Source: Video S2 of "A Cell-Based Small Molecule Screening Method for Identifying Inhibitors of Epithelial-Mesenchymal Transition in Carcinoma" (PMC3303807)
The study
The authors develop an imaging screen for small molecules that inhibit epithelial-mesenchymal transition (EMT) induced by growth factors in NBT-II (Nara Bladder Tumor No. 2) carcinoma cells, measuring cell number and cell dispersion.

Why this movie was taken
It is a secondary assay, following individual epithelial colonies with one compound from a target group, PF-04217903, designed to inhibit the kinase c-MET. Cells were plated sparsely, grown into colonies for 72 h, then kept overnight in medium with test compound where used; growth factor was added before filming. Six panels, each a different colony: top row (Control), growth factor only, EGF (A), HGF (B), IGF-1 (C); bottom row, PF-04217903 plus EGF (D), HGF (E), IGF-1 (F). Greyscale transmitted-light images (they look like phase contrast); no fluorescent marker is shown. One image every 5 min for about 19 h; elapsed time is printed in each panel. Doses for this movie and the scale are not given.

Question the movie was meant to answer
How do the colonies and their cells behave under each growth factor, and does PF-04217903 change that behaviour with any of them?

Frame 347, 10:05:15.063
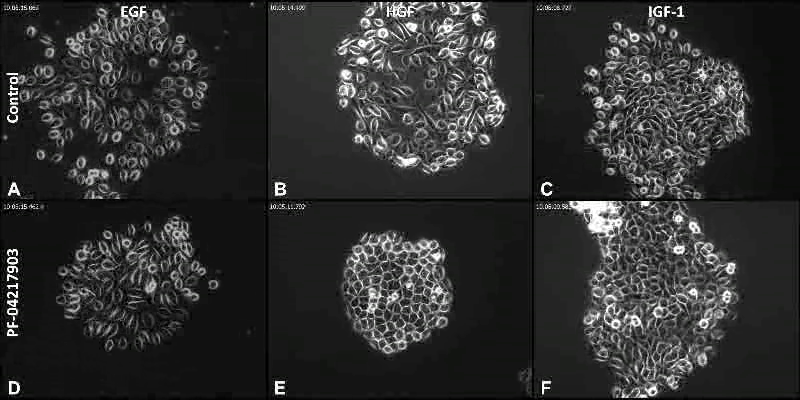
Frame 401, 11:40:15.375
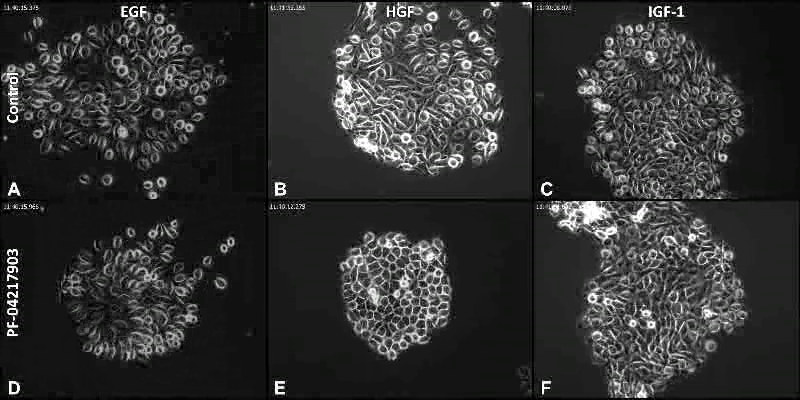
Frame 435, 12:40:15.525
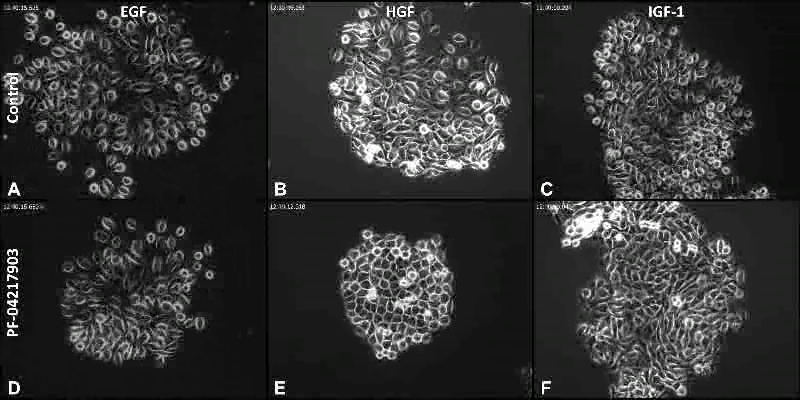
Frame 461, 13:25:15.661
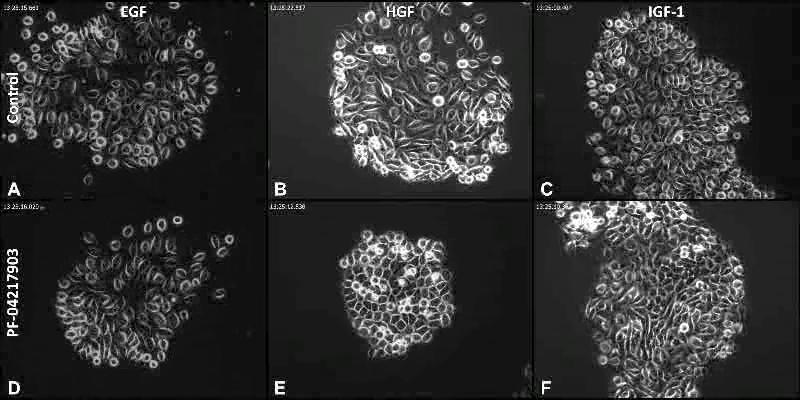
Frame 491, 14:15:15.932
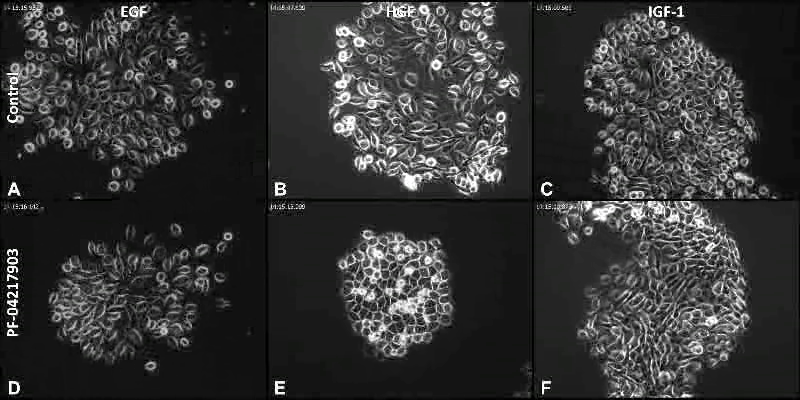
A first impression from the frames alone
Loosened cells stay inside a nearly smooth colony footprint, as if an invisible boundary held them. Seen: when the HGF interior is reduced to separate spindle cells (frames 335-353, 465-491), the rim is still a fairly continuous rounded line of cells and very few lie beyond it; EGF outliers often turn back. Cells with contacts weak enough to open large voids might be expected to leak out freely. Established: in other systems migrating cells can be confined by matrix they have deposited, and diffusible attraction or re-adhesion can also hold cells together. Inference: a conditioned-substrate footprint or a self-secreted attractant, rather than rim adhesion alone, may hold the group. The movie does not distinguish these.

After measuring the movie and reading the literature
HGF-loosened colony spreads with a compact edge
Under HGF, one carcinoma colony opens gaps inside and its visible area almost triples, yet almost no cell is seen to break away from its edge; the edge moves outward all the time, so it is not a fixed invisible boundary, and the movie cannot show whether lingering cell contacts, a deposited footprint or something else keeps it compact.

What is missing comes first: the tests that would separate contact, footprint and attractant (rim turning with and without neighbours, contact staining, conditioned or coated substrate, flow) cannot be run on this movie. The cause is untested.

The compact rim is real. The HGF colony opens into spindle cells, yet it had 0.00-0.21 detached objects per frame in frames 335-651 under 9 of 9 segmentation settings, and 103 of 144 pasted-in cells were recovered, so a steady leak would have been seen. Two of three other distinct HGF colonies are similar until late; the third is invaded by neighbours. Control clips are reused between movies.

The contrast with EGF is weaker than it looks. EGF counts were about 0.5-2.9, but were as high before scattering, so debris contributes, and the drug-blocked HGF colony reached 1.4. Clear outliers in colony D are seen by eye.

There is no fixed boundary. Visible area grows 2.8-fold although part of the colony leaves the panel; 41% of front measurements advance more than 3 px in about 70 min and 8% retreat. The rim loosens late, and in the paper's screen HGF wells spread widely with diffuse edges. EGF outliers return only in part: 28 of 82 tracks end near the colony, 37 are lost, and drift is not significantly inward.

Something probably retains the group, since toy crowds without bonds or footprint leak by 6 h. The simulations do not say what: only the strongest bonds at low speed stayed compact and they over-spread, while turning back at virgin ground fitted better, with free parameters and compactness built in. The direct memory test was negative in the colony at issue (P=0.18) and both EGF colonies, and positive in two of four HGF colonies under a null that acceleration violates.

I still prefer residual short-range cohesion during incomplete scattering (about 50%), because rim cells appear to touch (not counted) and the paper's blot shows E-cadherin lowered but strong after HGF. This is inference.

The paper does not comment on the rim, but its assay measures the largest connected colony and discards outliers. Footprint-guided migration is known in single MDCK and Caco2 cells (PMC8257581); co-attraction and collective HGF expansion are known from abstracts. What is left is a description from few colonies: HGF-treated NBT-II colonies thin and expand for hours before shedding cells.

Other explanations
(1) Deposited footprint / conditioned ground (about 18%). For: with turning-back probability 0.7-0.9 at virgin ground all 5 simulated settings reported with 0 detached and the sixth 0.5, and one (x1.53, 1.85, 2.22) is close to B; parameters were free and compactness is built in, so this is compatibility only. Re-advance over visited ground exceeded a phase-randomised linear-trend surrogate in 2 of 4 HGF colonies (S1 colony P<0.002; S3 colony 0.038), but not in the colony at issue (0.18), S5 (0.43), EGF A (0.83) or D (0.65); acceleration violates that null and sectors are correlated. Against: the front is usually at its own record and keeps advancing.
(2) Self-secreted attractant (about 10%). For: inward drift of 5 B tracks. Against: no significant drift in A or D.
(3) Crowding, division and limited time (about 15%): rim cells have simply not separated yet. For: rim loosening late. Against: simulated non-cohesive crowds leak by 6 h.
(4) Compression or segmentation hides outliers (about 7%). For: 28% of pasted cells missed. Against: 72% found.

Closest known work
Nearest opened: PMC8257581 (passages read): single MDCK and Caco2 cells deposit fibronectin/laminin footprints and turn back at the edge of visited ground, with a slowly extending domain. Same: slow extension of occupied area without escape. Differs: isolated cells, no HGF, shown with conditioned substrates; here a touching group and no substrate test.
PMC3272547 (abstract opening only): C3a co-attraction keeps mesenchymal neural crest clusters together. Differs: signal demonstrated there.
PMC5379206 (abstract opening only): MDCK islands under HGF expand collectively with straighter paths. Differs: confluent island, other cells.
PMC3435317 (abstract opening only): HGF/SF-induced coordinated motility in wound healing.
My searches returned no NBT-II paper on rim compactness, but the search covers only open titles and abstracts. Left as new: only the description in NBT-II colonies.

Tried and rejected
Static boundary: rejected, the front advances throughout. Memory test: raw difference large in every panel, mostly regression to the mean, not significant in B. Long-range attraction: no significant drift in A or D; B has too few tracks. HGF-EGF contrast by detached counts: weakened by debris in A and by counts in E. First simulation with long-range adhesion collapsed and was discarded; the second separates retention from none, not footprint from bonds. First segmentation run returned nothing and was redone.

